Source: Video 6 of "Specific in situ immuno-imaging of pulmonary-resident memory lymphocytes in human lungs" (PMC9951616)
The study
The authors develop antibody labelling combined with fibre-based endomicroscopy, aiming to look for resident memory T and B cells inside donated human lungs ventilated outside the body.

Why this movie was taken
It is a test step before antibody is put directly into the lung. Human lung digest cells were stained beforehand with FITC anti-CD69 (green) and PE-Dazzle anti-CD103 (red), then instilled into the alveolar space through the Panoptes fibre and imaged with KronoScan. Lung elastin also autofluoresces in green. Panels, left to right: green intensity, green lifetime, red intensity, red lifetime (green 498-565 nm, red 620-764 nm; excitation 490 and 590 nm). Colour bars run 10-100 for intensity and 0-5 for lifetime (unit not printed). Scale bar 100 µm. The system's stated rate is 3 frames per second; only frame numbers are printed (2 to 62), no elapsed time.

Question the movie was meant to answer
Can pre-labelled cells be told apart from the surrounding lung tissue, by intensity, by lifetime or by both, and in which channels?

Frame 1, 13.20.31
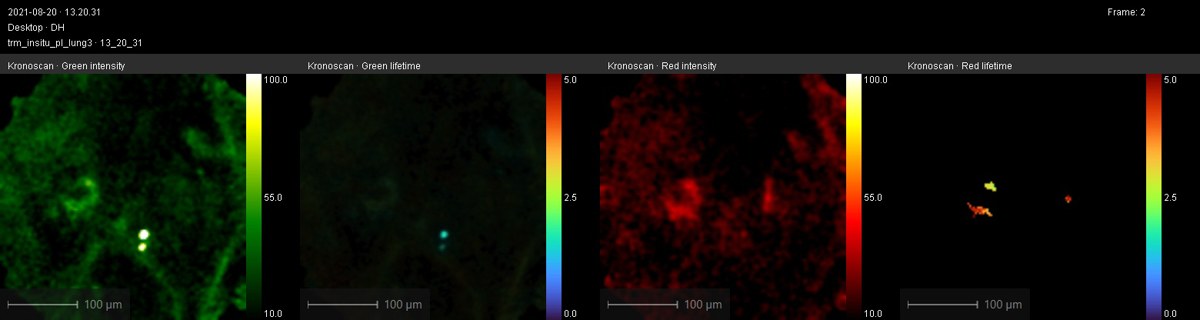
This is the distal human lung, where elastin fibres run through the alveolar walls and around their openings, letting the airspaces stretch and recoil. Resident memory T cells live among these walls: CD69 opposes S1PR1-driven exit from tissue, and CD103, paired with β7 integrin, binds epithelial E-cadherin [PMC6250821]. Here the cells were stained outside the lung and then instilled, so their position says nothing about natural residence; the test is whether antibody-bearing cells stand out from autofluorescent tissue.

Two compact bodies beside a branching elastin strand already do so in green. They approach the top of the intensity scale and have lifetimes of about 1.5 to 1.7, while the elastin network is much dimmer and its lifetime can hardly be read, because that display follows the brightest object. Their cell-like size, about 9 µm, and their brightness fit FITC anti-CD69 cells, though an autofluorescent macrophage or dye aggregate remains possible.

Neither body has a clear red counterpart, so CD103 is absent or below detection on them. Red signal instead lies on a ring-like structure about 50 µm across, also faint in green, and on a separate elongated patch. Their patchy red lifetimes, mostly about 3 to 4.5, probably reflect tissue autofluorescence, so red brightness alone does not identify a labelled cell here.

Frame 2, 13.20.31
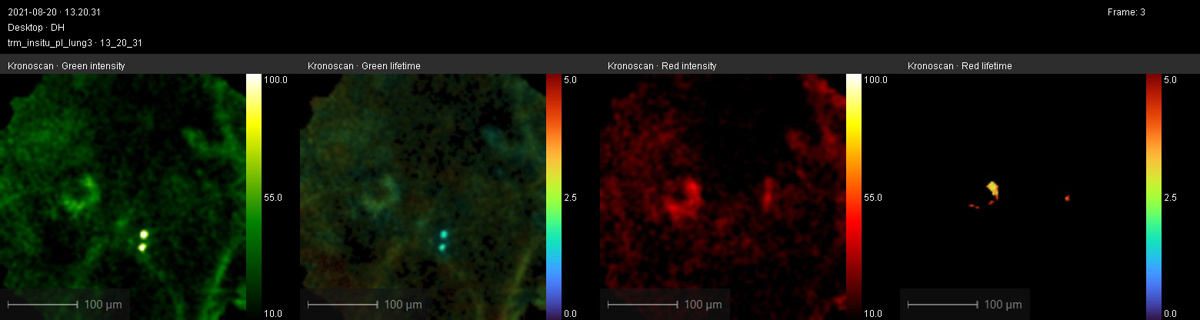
The two presumed CD69-labelled cells stay put beside the elastin strand over roughly a third of a second, still under 20 µm apart and near the top of the green intensity scale, so they are probably resting on or near the wall rather than drifting freely. Such a short interval cannot show firm attachment.

The tissue's own green decay can now be read. The ring reads about 2.1 and the elastin strands about 2.5, while both bodies share a shorter lifetime, about 1.6 to 1.7. One shared lifetime suits a single fluorophore such as FITC, whereas tissue probably mixes elastin with other emitters. The gap lets lifetime support intensity here rather than replace it, because one tissue branch near the field edge also decays fairly fast, at about 1.9.

The bodies still lack a clear CD103 signal, and the red lifetime patches change shape on the same ring, as expected from weak signal near a detection cutoff.

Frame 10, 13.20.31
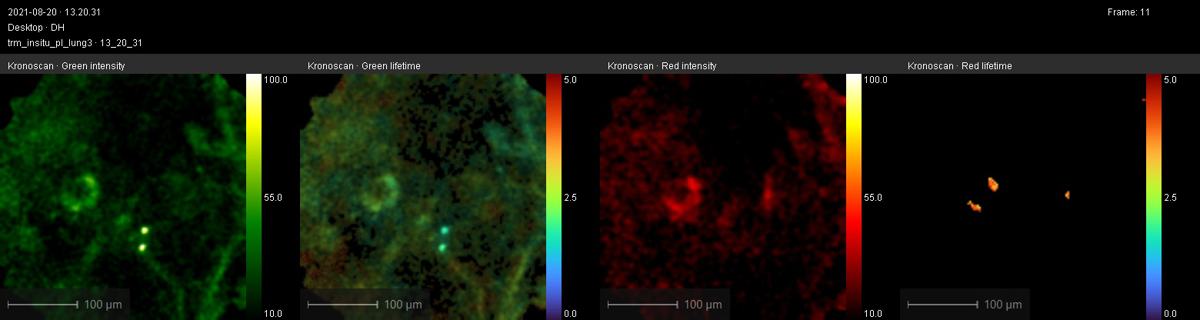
One presumed CD69-labelled cell shifts while its neighbour stays fixed. It fades from green intensity and lifetime for a single frame, returns dimmer in the next about 4 to 5 µm farther from the fixed cell, and brightens again within another frame. The fixed cell does not move, but the ring drifts about 3 µm over the interval in roughly the same direction, with a brief sideways jitter of similar size at the moment of loss. The wall may therefore explain part of the shift. At the stated frame rate the jump is far faster than T cells crawl in other tissues, so alveolar fluid, wall motion or contact with the fibre probably nudged a loosely held cell, perhaps briefly out of the detected plane. My earlier suggestion that both rest on the wall looks less secure.

Both finish somewhat dimmer, possibly from FITC bleaching or defocus, and their lifetimes lengthen slightly, to about 1.8 to 1.95. They still outshine tissue and decay faster than the ring, at about 2.2.

Red lifetimes recur at the same ring and elongated-patch sites, mostly near 3.5 to 4, supporting a fixed tissue source; neither cell shows CD103.

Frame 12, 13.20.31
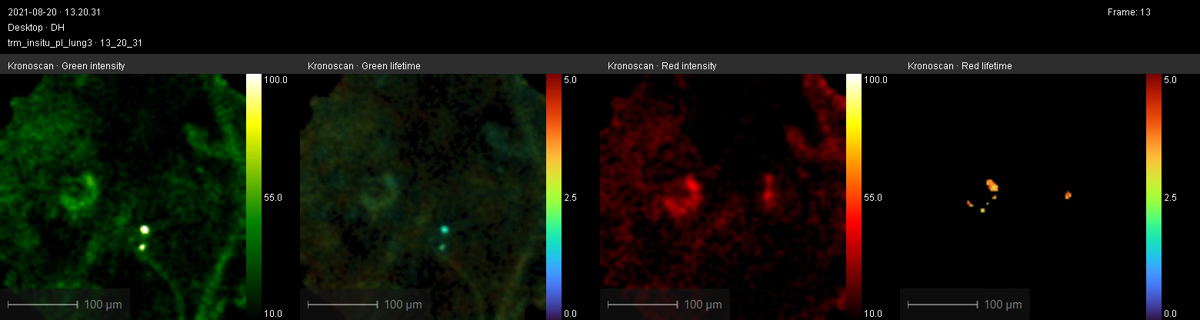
The two presumed CD69-labelled cells now hold still, about 25 µm apart, so whatever displaced one of them earlier has not moved either again. Their signals diverge: the cell nearer the ring brightens to the top of the green intensity scale, while its partner beside the elastin strand stays dimmer. Because the brighter cell recovers signal, bleaching cannot be the main cause of its earlier dimming; a small change in its depth or in light collection by the fibre is more likely.

The brighter cell shortens to a lifetime of about 1.65, while the dimmer one reads about 1.9 to 2.0, nearer the ring's 2.15. Probably FITC dominates the first, while tissue autofluorescence makes up more of the second's signal. Lifetime contrast therefore seems to weaken with label brightness.

The tissue's darkening in green lifetime is mostly display scaling, since the elastin strands remain visible in intensity. Neither cell shows CD103, and red lifetimes only fragment and regroup on the same tissue.

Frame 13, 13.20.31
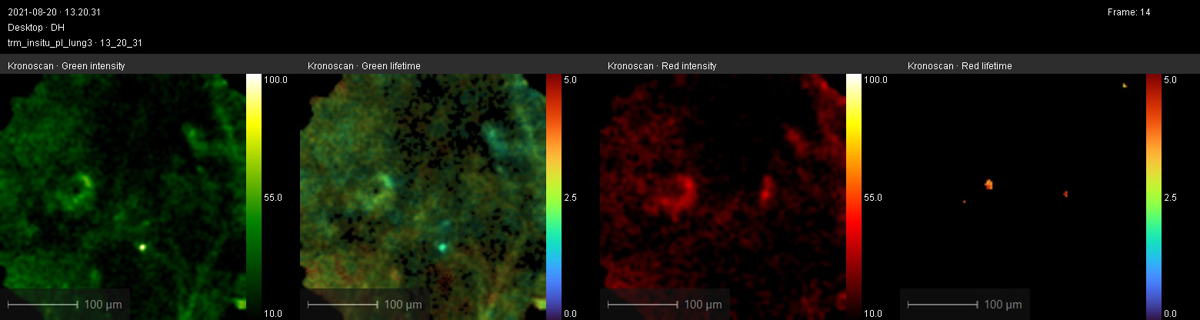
The alveolar wall starts to move, and the brighter of the two presumed CD69-labelled cells drops from view in the same frame. The ring jumps about 7 µm and the elastin strands beside the pair lose their pattern, while the other cell stays fixed and compact. Only a faint smudge of short lifetime, about 1.9, remains some 8 to 9 µm from the lost cell's site, perhaps the same cell out of focus. Bleaching is unlikely, since its neighbour persists under the same illumination. More probably, the moving wall and the fluid over it carried a loosely held cell out of the detected depth. One frame cannot show whether it has left for good.

The remaining cell reads about 1.85, still shorter than the ring's 2.2, so its label is still recognisable.

With the brightest cell gone, tissue lifetimes brighten across the field, supporting display scaling rather than a tissue change. No CD103 signal appears on the remaining cell.

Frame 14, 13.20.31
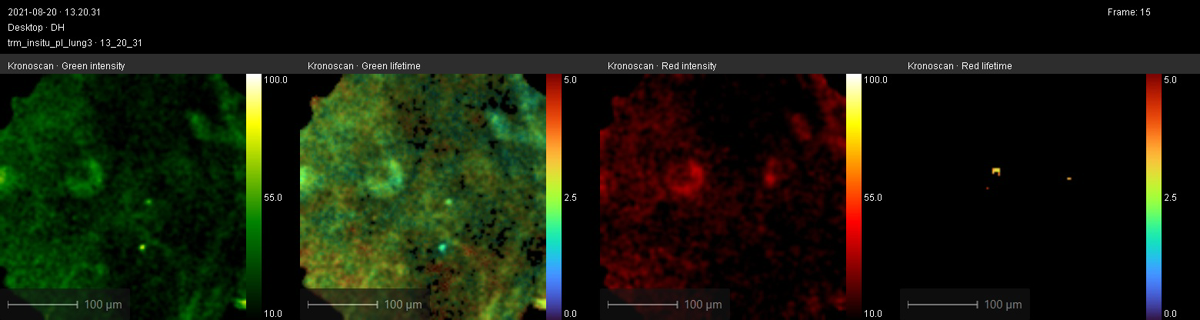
The alveolar wall now slides about 24 µm across the fibre face within one frame, while the brightest presumed CD69-labelled cell does not move. The ring, the elongated patch and the red lifetime spots all shift together, and new tissue enters the field behind the ring. That common motion confirms that the red lifetimes come from tissue, probably as autofluorescence. In a ventilated lung a breath could drive such a slide, but one event cannot distinguish that from a slip of the fibre.

Because the stationary cell ignores this motion, I was probably wrong to place it on the wall: it is more likely held against the fibre tip, though debris stuck there would look the same.

A second, dimmer compact body now lies about 65 µm from it. Its offset from the earlier smudge, about 31 µm, is somewhat larger than the tissue shift, so it may be the lost cell coming back into focus and carried with the moving wall and fluid, although a newly arrived cell is possible. Its lifetime, about 2.2, matches that of the ring, so compactness separates it from tissue better than decay. Neither body shows clear CD103.

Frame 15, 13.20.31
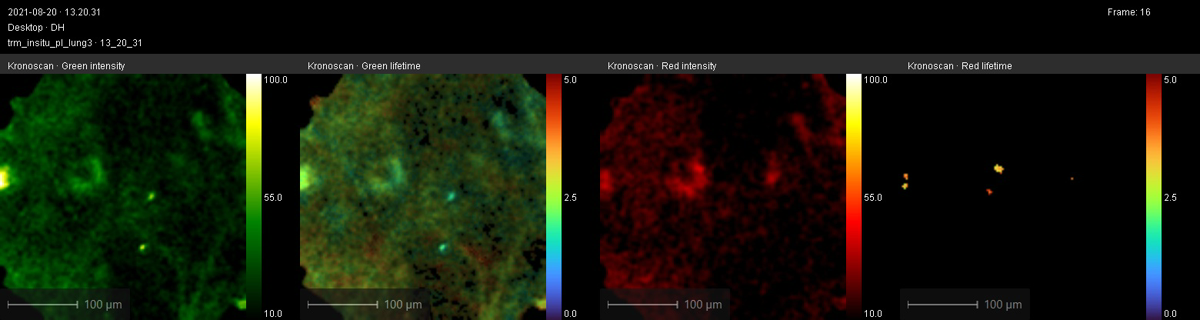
The second compact body brightens, and its lifetime falls from about 2.2 to 1.85, close to the stationary presumed CD69-labelled cell at about 1.9. It has probably come into better focus, so FITC now outweighs the tissue light mixed into its signal. My last remark that compactness separates it from tissue better than decay therefore applied only while it was dim.

It also moves about 9 µm, while the ring shifts only about 3 µm and the first body stays put. This suggests a loosely held cell carried by fluid, partly independent of the wall, though depth change could contribute. It may still be the lost cell or a new arrival.

A structure at the field's edge, brought in by the wall's slide, now outshines both bodies in green. Its lifetime is longer, about 2.35, much like the ring and strands, and it carries red signal with lifetimes of about 3 to 4. It is probably autofluorescent tissue or a macrophage on the wall, showing that green brightness alone can mislead. Neither compact body shows clear CD103.

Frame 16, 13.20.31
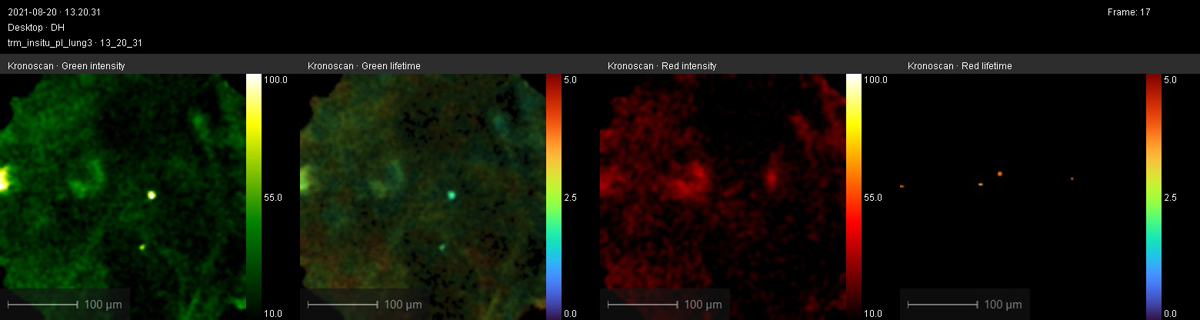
The loose presumed CD69-labelled cell, nearer the ring, passes into best focus: it brightens strongly, broadens and reaches the top of the green scale, while the fixed cell about 75 µm away fades only slightly. A change confined to one cell argues against a common cause such as laser power. More likely, the loose cell moves or turns slightly in depth, perhaps in alveolar fluid, changing how much FITC light the fibre collects. The ring shifts only about 3 µm.

The brightening cell keeps a lifetime of about 1.85, while the fixed one reads about 2.1, close to the ring. The cells stand out best when brightness and short decay agree. The bright edge structure still reads about 2.4.

Even now, the loose cell has no clear red counterpart, strengthening the case that its CD103 is absent or below detection. The ring's red lifetime spots only shrink and scatter, consistent with weak tissue autofluorescence.

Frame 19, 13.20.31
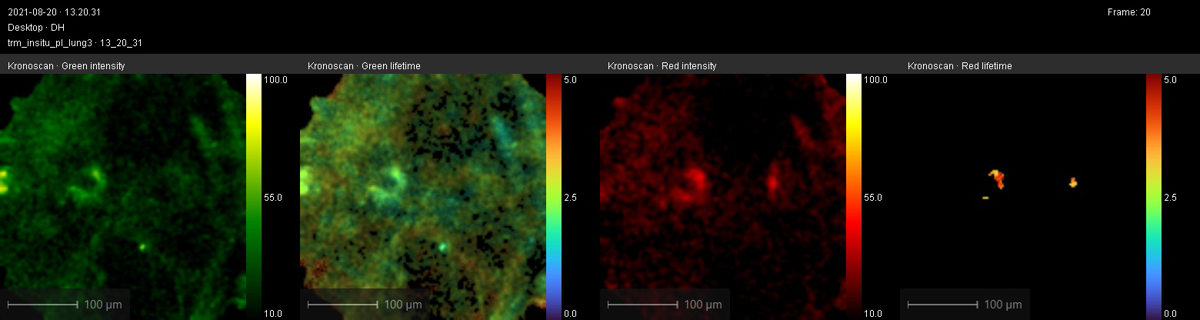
The alveolar wall slides back, and the loose presumed CD69-labelled cell leaves the detected depth as it does so. The ring recovers about 6 µm in the frame of the loss and about 10 µm over this second, roughly 40 per cent of its earlier displacement, and the cell stays absent for all three frames. Its partner holds its place and nearly all its signal, so bleaching is unlikely. The cell came into view with the wall's slide and goes as the wall returns, so the same motion, or the fluid it moves, probably carries it in depth. Only a faint area of slightly short lifetime, near 2, marks its former site.

The fixed cell is only moderately bright but still compact, with a lifetime just above 2, close to the ring's roughly 2.15. Lifetime separates it better from the edge structure, which reads about 2.45 as it splits into two spots and begins to dim, again as the wall moves.

The tissue's late lifetime brightening follows that dimming, mainly through display scaling. Red lifetimes regroup on the ring and elongated patch, while the fixed cell shows no clear CD103.

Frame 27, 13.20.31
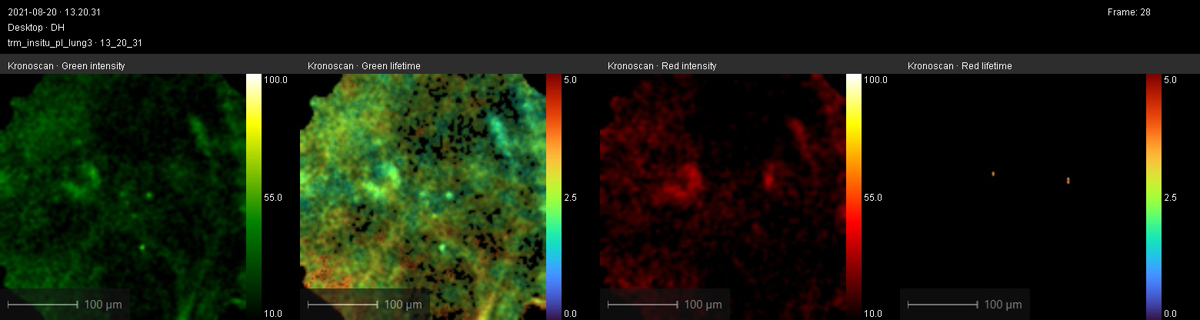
The alveolar wall drifts slowly back, then jumps about 9 µm in its earlier direction at the very end, and a compact body appears with the jump. This second slide starts 13 frames, about 4.3 seconds, after the first, so the ventilator may be driving it, although two events do not prove a rhythm. The body lies about 75 µm from the fixed cell, close to where the loose presumed CD69-labelled cell was last seen, and its lifetime near 2 suits FITC mixed with tissue light. A returning cell is therefore more likely than a third one, but one moderately bright frame cannot settle it.

The fixed cell keeps its place throughout, further supporting contact with the fibre tip. As it slowly dims, its lifetime lengthens to about 2.35, past the ring's 2.2, then shortens slightly; tissue light probably makes up more of its signal.

The bright edge structure fades over several frames while the wall recovers, as expected of an object on the wall that is carried out of the field. Neither compact body shows clear CD103, and the tissue's red lifetimes shrink to specks near the detection limit.

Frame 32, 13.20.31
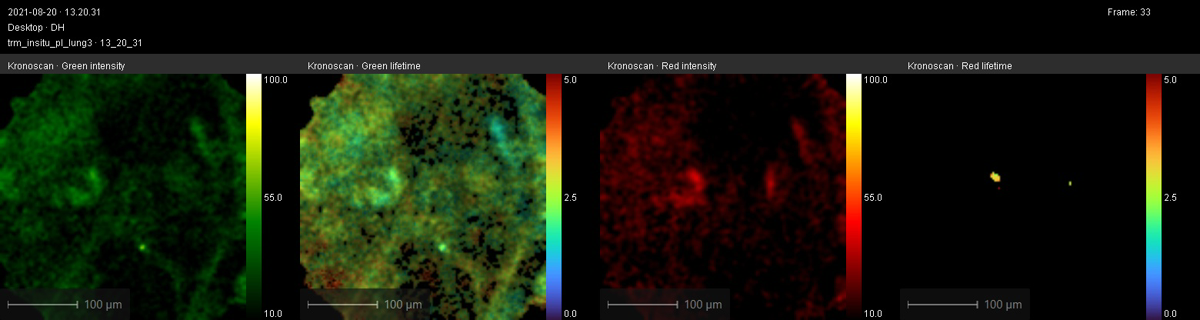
The alveolar wall completes its second slide, pauses and returns, and the loose presumed CD69-labelled cell stays in view only while the wall is displaced. It persists over four frames, about a second, so it was a real compact body. It brightens as its lifetime shortens from about 2.05 to 1.8, then vanishes within one frame, just as the ring moves about 6 µm back. Its first departure also came with the wall's return, so this repeat favours one cell carried in and out of the detected depth by wall motion and the fluid over it, although its identity between visits is unproven.

The fixed cell stays put, dims while the wall is displaced and recovers as the wall and its elastin strand return, so focus or light from the tissue behind it affects its brightness. Its lifetime, 2.0 to 2.2, overlaps the ring.

The bright edge structure resurfaces beside the ring during the slide and is gone by the end. Its repeat on the same cue marks it as part of the wall or something attached to it. Its lifetime, about 2.2, is longer than the loose cell's. Red lifetimes flicker only on the ring and elongated patch, and neither cell shows clear CD103.

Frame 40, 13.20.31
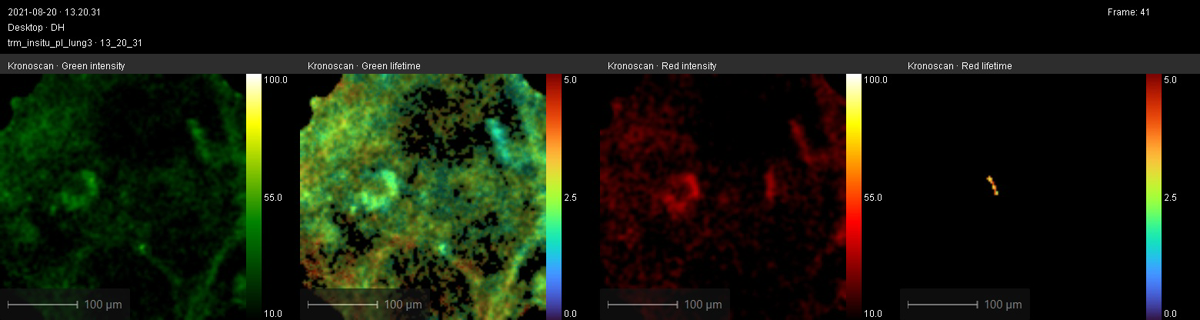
The fixed presumed CD69-labelled cell loses a little more green signal over about 2.7 seconds at the stated rate without leaving its place, until it is little brighter than the ring. FITC bleaching is plausible for a cell held under constant excitation, though a slow depth change is possible, because the wall is also resettling: the ring's outline becomes more complete and nearby elastin strands sharpen. The ring drifts about 6 µm over the interval and the cell does not follow, which again suits contact with the fibre tip. The cell's loose partner does not return while the wall is near its resting position.

Lifetime does not make up for the lost brightness, since the cell, at about 2.1 to 2.3, overlaps the ring at about 2.15. A rod-like tissue branch near the field edge reads shorter than either, about 1.8 to 1.95, and has red signal. It is probably autofluorescent tissue, so tissue does not always decay more slowly than a weakly labelled cell. Compact shape now helps most.

CD103 remains undetected on the cell; red lifetimes dwindle to specks on the ring.

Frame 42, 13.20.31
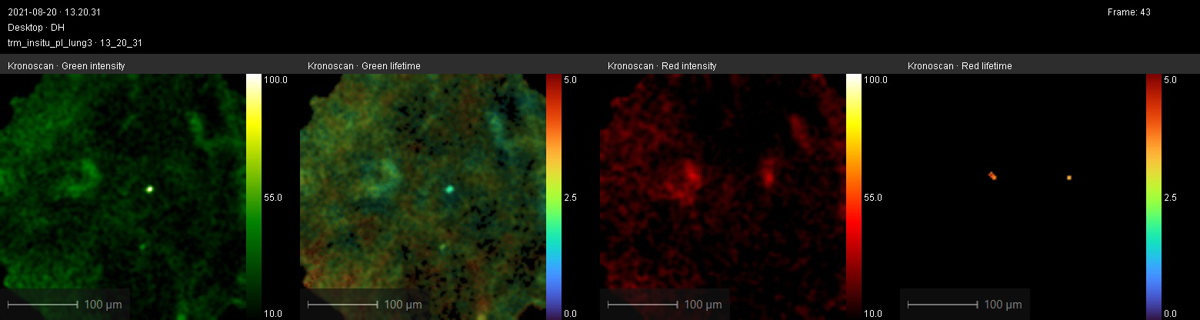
The alveolar wall slides a third time, and a bright compact body enters the detected depth with it. The ring moves about 6 µm and then 12 µm over two frames, blurring as it goes. The slides now start about 13 to 15 frames, or 4.3 to 5 seconds, apart, and each has been fast out and slow back. That rhythm fits ventilation, since explanted human lungs imaged this way have been ventilated at 12 breaths per minute [PMC7485201], one breath every 5 seconds.

The body lies about 83 µm from the fixed presumed CD69-labelled cell, close to where the loose cell appeared in the last slide, and has a lifetime of about 1.8. It is therefore probably that cell carried back by the breathing wall and its fluid, though a new arrival is not excluded. It clearly outshines the ring, at about 2.15, so intensity and lifetime separate it from most of this tissue. The rod-like structure, near 2, comes closest in lifetime but not in shape or brightness.

The fixed cell stays put and dims as the elastin strand behind it loses focus, reading about 2.25. The new body has no clear CD103 signal; red lifetimes lie on the ring and elongated patch, consistent with tissue autofluorescence.

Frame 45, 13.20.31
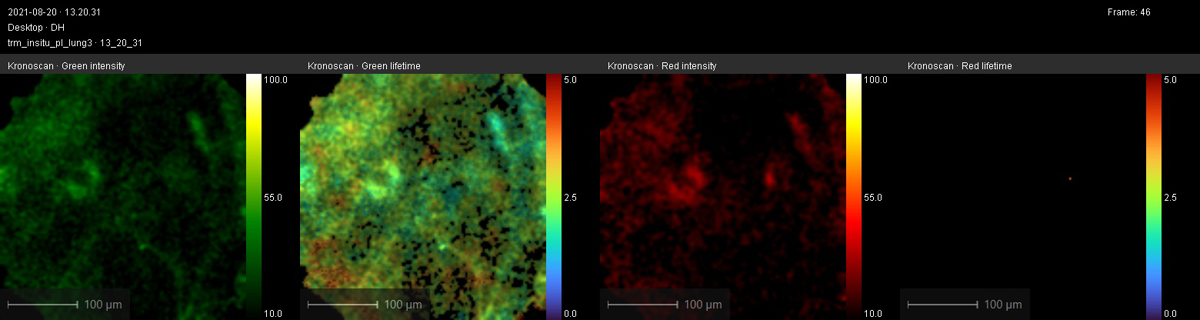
The bright loose body, a presumed CD69-labelled cell, leaves the detected depth within one frame, after holding one place and a lifetime of about 1.8 to 1.9 since it arrived. The ring, displaced by the latest slide, has just begun to move back, by about 3 µm. The cell has now left soon after the wall starts to return in all three slides, so breathing-driven motion in depth fits better than bleaching. It does not brighten first this time, so earlier brightening is not a reliable sign of departure. A patch of short lifetime, about 1.8 but no brighter than its surroundings, lingers near its former site, perhaps its out-of-focus light.

The fixed cell stays in place and dim, near 2.2 to 2.3. The elastin strand beside it is only starting to clear, so bleaching and the wall's position cannot yet be separated. It is now little brighter than tissue and overlaps it in lifetime, so only its compact shape identifies it.

The tissue's brighter lifetime display again follows loss of the brightest cell. Neither cell showed clear CD103; red lifetime falls to one speck on the elongated patch.

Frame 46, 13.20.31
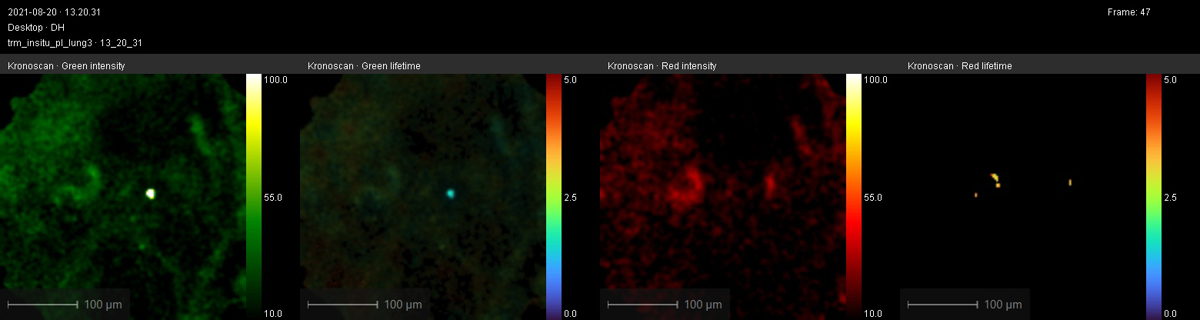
The loose presumed CD69-labelled cell returns to best focus within one frame while the alveolar wall is sliding back. It reappears as a compact body at the top of the green intensity scale, about 6 to 7 µm from where it was last seen, displaced the way the ring is moving; the ring itself shifts about 4 to 5 µm in this frame. The wall therefore probably helped to bring it in, together with movement in depth through alveolar fluid. It also lies within several micrometres of the short-lifetime patch left after its disappearance, which supports the patch being the cell's own out-of-focus FITC light and makes a returning cell more likely than a new arrival.

The returning cell reads about 1.5, far shorter than the ring at about 2.2, so intensity, compact shape and lifetime agree best when FITC dominates. The faded fixed cell, about 76 µm away, stays where it was. The tissue's dimmer lifetime display follows the cell's return and is mainly scaling.

There is still no clear CD103 signal even at this brightness. The red lifetimes, about 3 to 3.5, reappear only on the ring and the elongated patch.

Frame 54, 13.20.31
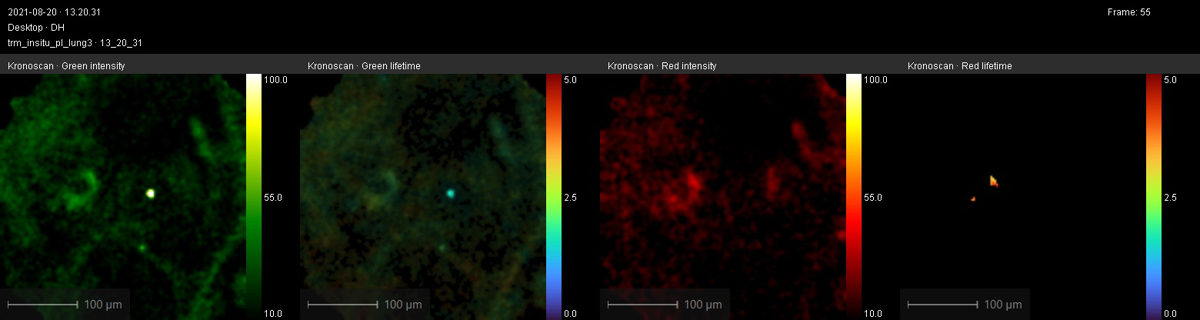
The loose presumed CD69-labelled cell now holds one place for about 2.7 seconds at the stated rate, its longest steady spell. It stays at the top of the green intensity scale with a lifetime of about 1.45 to 1.65, against the ring's 2.1 to 2.2. The wall meanwhile settles back: the ring drifts about 5 µm and the longer elastin strands become clearer. The cell moves less than half a micrometre, so it is not riding on the wall and may have lodged against the fibre tip.

The fixed cell, about 78 µm away, is clearer again, still compact with a lifetime of about 2.1 to 2.25. Its partial recovery coincides with the return of the elastin strand behind it, so the wall's position affects its brightness. It remains much dimmer than at the start, so bleaching may also contribute.

Only a trace of red lies on the bright cell, close to the background level and without a measurable red lifetime. It could be FITC light spilling into the red band or very weak label, so CD103 is still not shown. Red lifetimes flicker mainly on the ring, near the detection limit, so lasting separation from tissue here comes from green.

